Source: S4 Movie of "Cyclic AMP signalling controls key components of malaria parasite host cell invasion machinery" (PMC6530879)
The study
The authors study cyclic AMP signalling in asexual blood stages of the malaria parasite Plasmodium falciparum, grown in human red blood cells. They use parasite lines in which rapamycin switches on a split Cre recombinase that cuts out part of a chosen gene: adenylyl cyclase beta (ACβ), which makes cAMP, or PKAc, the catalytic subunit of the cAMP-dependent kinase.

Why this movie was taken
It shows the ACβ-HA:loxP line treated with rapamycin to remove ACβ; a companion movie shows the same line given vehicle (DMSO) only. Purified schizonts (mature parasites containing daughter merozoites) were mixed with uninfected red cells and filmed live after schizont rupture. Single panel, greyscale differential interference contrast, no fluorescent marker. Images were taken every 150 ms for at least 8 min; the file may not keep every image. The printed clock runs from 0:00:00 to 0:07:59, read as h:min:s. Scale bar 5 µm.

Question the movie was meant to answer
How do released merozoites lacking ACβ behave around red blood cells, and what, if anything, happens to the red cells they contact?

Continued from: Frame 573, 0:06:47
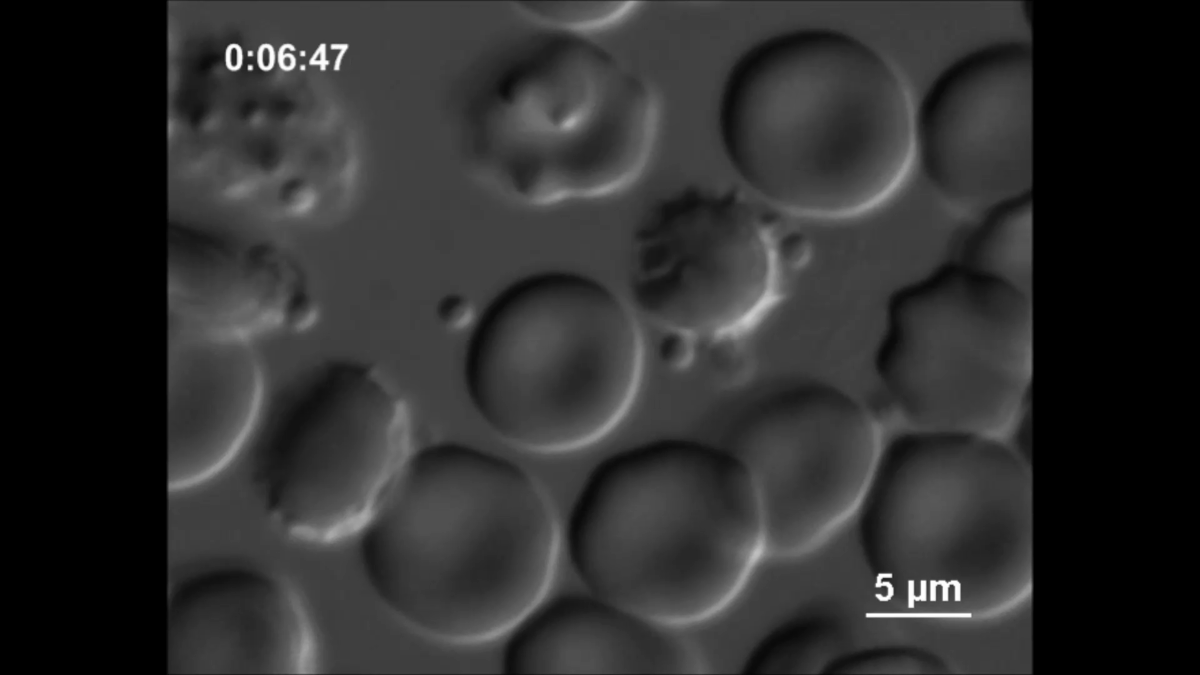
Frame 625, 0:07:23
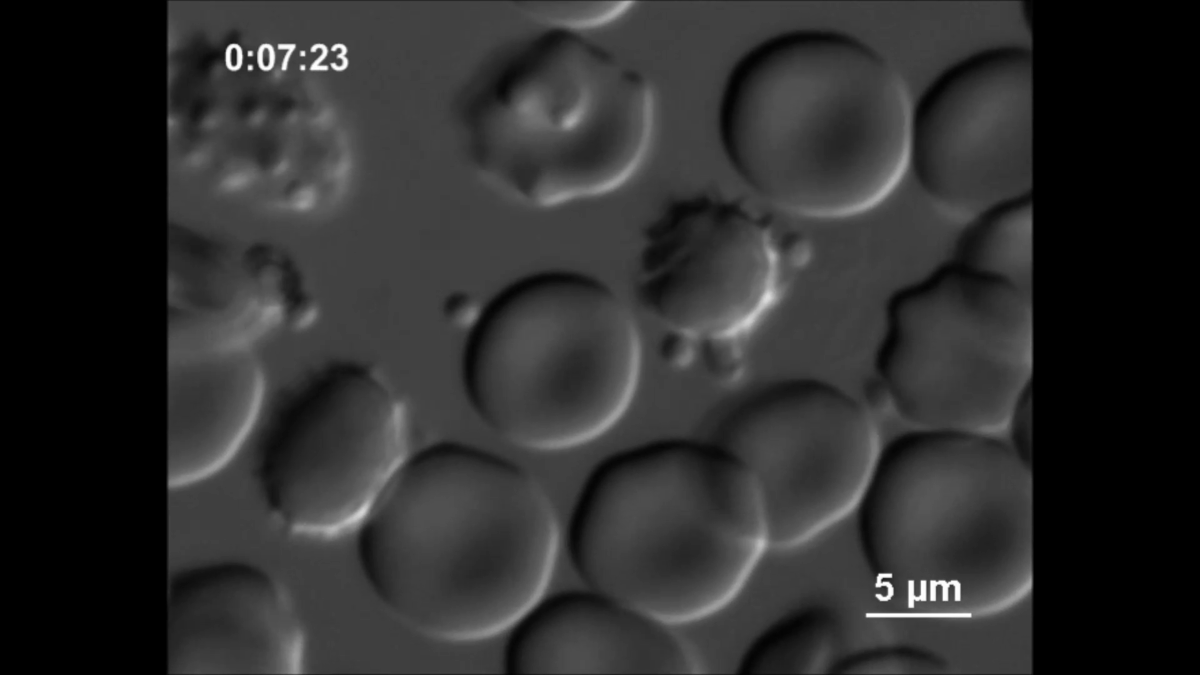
Both reacting red cells remain echinocytes more than seven minutes after the parasites were released, and neither moves back toward a smooth disc. The central cell stays compact and nearly round, with short spikes and ridges along its upper and left margins. This fits a lasting loss of salt, water or membrane area, none of which is measured here. The left-hand cell keeps its oval, finely spiked form; its lower rim looks a little thinner, but a slight focus change could explain that.

The pale body below the central cell sharpens at about 7:05, softens, then returns at 7:23 as a rounded body the size of the merozoite beside it. A second merozoite is therefore now likelier than a shed vesicle. With the one at the right rim, probably three parasites remain outside this host.

A merozoite-sized body is again distinct beside the right-hand scalloped cell, so the earlier blurring there was probably defocus rather than entry. The smooth neighbour still shows no deformation with a merozoite at its margin, so prolonged contact alone does not provoke the host.

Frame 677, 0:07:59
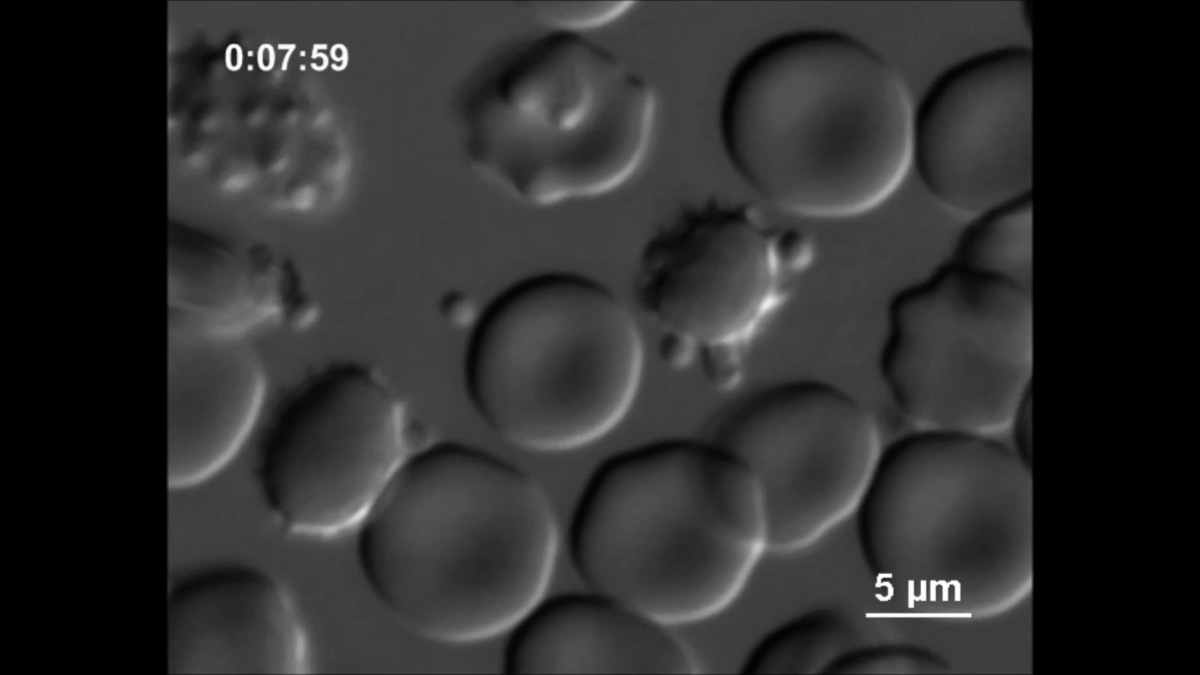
The movie ends with both reacting red cells still echinocytic and no merozoite seen entering either. In other work a normally invaded red cell takes 5–10 min to recover (PMC4344246), so persistence for nearly 8 min is not by itself abnormal. Around the compact, spiky central cell, three merozoite-sized bodies hold their places outside, and the one at the right rim sharpens. A similar body also reappears beside the left-hand echinocyte, faint by 7:28 and distinct at 7:59. It lies where the parasite was lost from view around 4:00, and cell edges in the field also sharpen again about now, so defocus explains that loss better than detachment or late entry.

The merozoite in the gap beside the right-hand scalloped cell sharpens by 7:34 and fades by 7:41 without denting any neighbour, so it probably drifted out of focus on a weak hold.

Merozoites from the ACβ-deleted line can therefore deform hosts and probably trigger echinocytosis, but appear to stall before internalisation. Merozoites lacking PKAc behave the same way in other work: they deform and crenate red cells, stay attached and rarely enter (PMC6786871). Lost PKA phosphorylation of the AMA1 tail could explain this, though the movie shows neither phosphorylation nor the junction, and the vehicle control is needed to attribute the block to ACβ.

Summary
Merozoites must bind a red cell, deform it, form a tight junction and drive themselves inside. Just-released merozoites of the ACβ-deleted line complete the early part of this sequence on four hosts, but only two of these crenate. On the scalloped cell above the central one, a merozoite pulls the membrane into deep folds from about 10 to 18 s; the cell springs back by 19 s, and the parasite rests on it until lost from view at about 37–40 s. The smooth neighbour is creased at 17 s and smooth again by 19 s. The central red cell, surrounded by merozoites, turns from smooth to spiky between about 5 and 17 s. On the left-hand cell, one merozoite pulls in repeated bouts (about 17–20 s, 24–35 s, then from 38 s), probably through surface adhesins and its actomyosin motor. The membrane rebounds after the first two bouts, but after the third it collapses (48–54 s) and by 61–68 s passes into lasting echinocytosis, becoming a finely spiked oval by 1:41. The central cell compacts further from about 4:50 and gains short spikes by 5:45. Neither host recovers by 7:59, when merozoite-sized bodies still lie outside both.

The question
The merozoites attach, deform red cells strongly and probably trigger echinocytosis, but none is seen entering. Left-hand cell: creases at 0:30, crumpling at 1:01, merozoite outside at 1:41 and 3:44. Central cell: spikes at 0:30, three probable merozoites outside at 7:59. In the DMSO companion, merozoites deform hosts in a similar way and arrows mark parasites followed at host margins as they appear to enter, so deformation looks much alike with and without ACβ. The movie therefore answers clearly what happens to contacted cells, but only partly why invasion stops. Few parasites are followed, some leave focus, and rhoptry release, the junction and AMA1 phosphorylation are invisible. A block after deformation but before internalisation is an inference, though it matches published PKAc-deficient merozoites (PMC6786871).

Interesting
1. Pulling and crenation come apart. Two hosts are pulled hard and relax without new crenation, while the left-hand cell switches to lasting crenation at about 1 min after three bouts. In other work, blocking RH5–basigin leaves deformation but abolishes echinocytosis (PMC4344246), so rhoptry discharge may be the switch. The difference is clear, the trigger is a guess. Image a rhoptry marker and a calcium dye, and block RH5–basigin binding.

2. Merozoites stay beside the shrinking central cell for minutes, with narrow gaps by 5:45, and the host does not recover. They may be held by thin tethers or stalled junctions. Lasting crenation is not unique to this line: in the DMSO companion a host crenates at about 6:16–7:00 on its clock and is still compact at 11:19. Persistence is fairly certain, the cause is not. Label RON4 and AMA1, test dye entry, and pull parasites off with optical tweezers.

3. One merozoite, probably among those that creased the smooth neighbour at 17 s, then rests on its face until about 3:26, wanders more than 1 µm and leaves by 3:36. It could be spent, misoriented or facing an unreceptive host. Its long stay is clear; release rather than entry is likely, not certain. Move such merozoites to fresh cells with tweezers, with an apical marker.

